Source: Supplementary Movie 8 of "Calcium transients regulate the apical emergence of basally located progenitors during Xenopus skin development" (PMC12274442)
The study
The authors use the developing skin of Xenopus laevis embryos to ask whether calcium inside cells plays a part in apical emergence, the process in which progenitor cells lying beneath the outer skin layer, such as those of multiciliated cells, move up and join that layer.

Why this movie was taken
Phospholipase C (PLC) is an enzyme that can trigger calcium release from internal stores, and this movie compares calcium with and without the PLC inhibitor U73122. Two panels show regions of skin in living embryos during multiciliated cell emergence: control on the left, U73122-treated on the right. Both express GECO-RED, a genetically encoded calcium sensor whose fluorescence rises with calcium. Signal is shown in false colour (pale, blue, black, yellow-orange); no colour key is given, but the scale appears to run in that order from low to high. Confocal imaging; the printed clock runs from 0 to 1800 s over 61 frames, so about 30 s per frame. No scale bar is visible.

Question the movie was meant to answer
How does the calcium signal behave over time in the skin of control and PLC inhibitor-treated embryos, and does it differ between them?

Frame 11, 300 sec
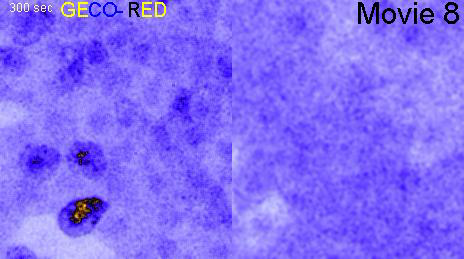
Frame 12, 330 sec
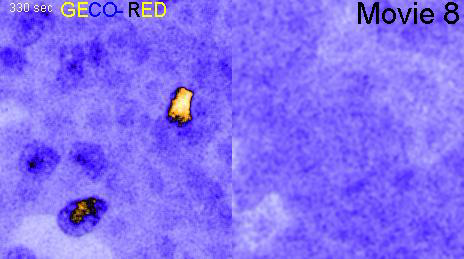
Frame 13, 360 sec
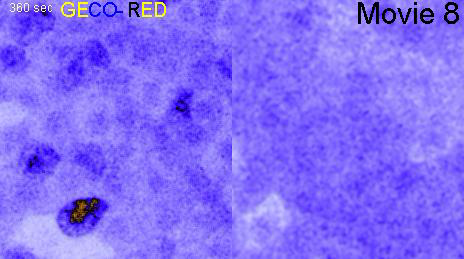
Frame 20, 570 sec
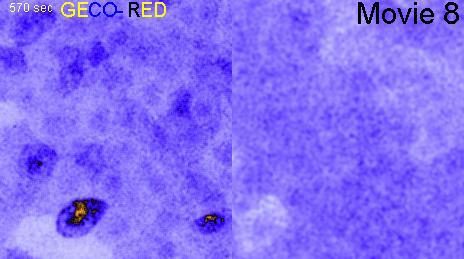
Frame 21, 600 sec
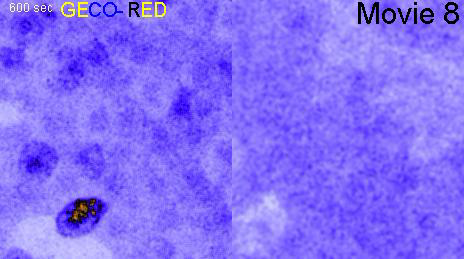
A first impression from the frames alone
The same two separated cells fire close together twice, about 17 to 18 minutes apart, in reversed order. Seen in frames: the second responder rises at 300 s and the third at 330 s. The third then rises again at 1350 s and the second at 1410 s. These are the only two cells that fire twice, and each repeat pairs them within about a minute. My notes treated the cells as independent because nothing visible travels between them, and that misses this pairing. Inference: a shared slow drive, such as a tissue tension change, a secreted ligand acting through PLC, or a similar refill time after near-simultaneous firing, could bring both to threshold together without a relayed wave. The reversed order argues against one cell always triggering the other. With two pairings picked out after the fact, chance is a serious alternative.

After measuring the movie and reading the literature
Two cells' repeated near-coincident calcium flashes: probably chance
In frog embryo skin, two separated cells do flash with calcium within about a minute of each other twice in half an hour, but this one pair is most simply explained by chance, although two other movies show a weak tendency for cells to be active together that could not be explained away.

What would be needed first: a test of pair timing with enough power, several embryos, and an imaging control. It cannot be run on these files. The tests that could be run are mixed.

Progenitors in the frog embryo skin flash with calcium as they push into the outer layer. The reported four flashes are real, 4 of 4: the pair cell at 300 and 1410 s, the elongated cell at 330 and 1350 s, without drift or background change. The order reverses. But 'the only two cells that fire twice' holds only for large flashes. Counting weak rises, all four transient cells have two or more.

Is the pairing more than chance? Within Movie 8, the chance of some pair matching twice is 1.2% for strict events, 4.5% with a long refractory time and 14% with weak events, for a pattern chosen afterwards. Traces of its firing cells are uncorrelated (p=0.60). In the larger Movie 1, doubly paired cells were 5 of 55 pairs against 4.15 expected (p=0.40) before a brightness step. Including the step gave p=0.011, but many traces jump there together. This test detects one coupled pair only 9-13% of the time and three pairs 59%, so it cannot clear this particular pair.

Some results go the other way. Movie 1 coincidences within two frames reached p=0.05, a late segment p=0.022, and whole traces show a tiny positive correlation, 0.015-0.030, p=0.027-0.12. In Movie 11, of a different cell type and stage, six spots correlate at 0.096 (p=0.001), while bright non-firing spots do not. Gain correction leaves 0.079 (p=0.006), yet its event test is significant only at the lowest threshold. Strict independence is therefore not proven; a weak common influence or an imaging effect remains possible.

The best account of this pair is still coincidence among largely independent, irregular firing (about 0.75). Similar refill times or a weak shared drive are rivals. Neither stores, tension nor ligands were measured, so all mechanisms are inference. Reversed order and distance disfavour a relay.

The authors call the transients cell-autonomous and asynchronous and show repeat firing (Fig 1E). The nearest outside paper, PMC11942550, calls them stochastic in Xenopus MCCs. I found no pair-timing test in either. Fig 4C omits two of the four flashes. What is new is only this pair, which is weak evidence, and the faint correlation elsewhere, which needs faster, wider recordings with a calcium-insensitive reference dye and time-shuffled comparison.

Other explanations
1. Weak shared drive (tension, ligand, gain common to cells) (about 0.12). For: the Movie 1 and Movie 11 correlations above. Against: none in Movie 8 (p=0.60-0.75); A and D join neither pairing; no displacement at the events. In Movie 11, green mean brightness was also raised about 2-3 noise units at frames 7, 8, 43 and 45; gain correction left a correlation of 0.079 (p=0.006), so an imaging cause is not settled.
2. Similar refill times after a chance first coincidence (about 0.1). For: intervals 1110 and 1020 s; a shared mean interval with 10-30% spread makes the second pairing 13-37% likely, against 10% if uniform. Against: irregular intervals in Movie 1 and C's weak 90 s rise. Store refilling was not measured.
3. Relay or one cell triggering the other (about 0.02). Against: reversed order, 109 px gap, no visible travelling signal at 30 s sampling.
4. Focus, drift, laser or splice artefact in Movie 8 (about 0.01). Against: steady background and drift; the persistent cell does not jump at these frames.

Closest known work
PMC12274442 (source, opened): same cells and sensor; states asynchronous repeat firing, no pair-timing test found. 
Nearest outside paper, PMC11942550 (opened by search terms): Xenopus MCCs with GCaMP6s; bursts 'appeared stochastically in individual MCCs'; IP3 pathway. Differs: no pair-timing test in the passages read. 
PMC4510484 (opened by search terms): Drosophila embryo epithelium; 97% of 1084 spikes in single cells, 3% spreading to neighbours; different organism, 1-10 s sampling. 
PMC2917103 (opened by search terms): random IP3 spike intervals with a refractory time; cultured cells and modelling. 
PMC5317010 (not opened): waves and local spikes in fly discs. 
Left as new: only this unremarkable pair and the weak, uncontrolled correlation in Movies 1 and 11.

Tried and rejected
Movie 1 over all 120 frames gave excess doubly paired cells (5 of 36 vs 1.35, p=0.011, z>=25, 2 frames) and excess coincidences (82 vs 65.5, p=0.017, z>=18, 2 frames), including a triple match near frames 15, 41 and 82. A brightness dip and step common to many traces at frames 75-79 precedes the 81-86 cluster; excluding it gives 3 of 36 vs 1.56 (p=0.18). Its cause is unknown and real events may have been discarded with it. 
Movie 11 event test: lowest threshold (29 events, 8 cells) 21 coincidences vs 10.7, p=0.003, and 6 of 15 double pairs, p=0.004; at the two higher thresholds p=0.57-1.0. I first dismissed this movie as noise; the trace tests show that was too quick. The six spots were chosen from its own detections. 
The many settings are not corrected for multiple testing. Movie 2 has registration jumps up to 27 px. Movie 1 cells were grouped automatically, not curated by eye, so merges or splits may remain. Movie 7 was opened, not analysed.

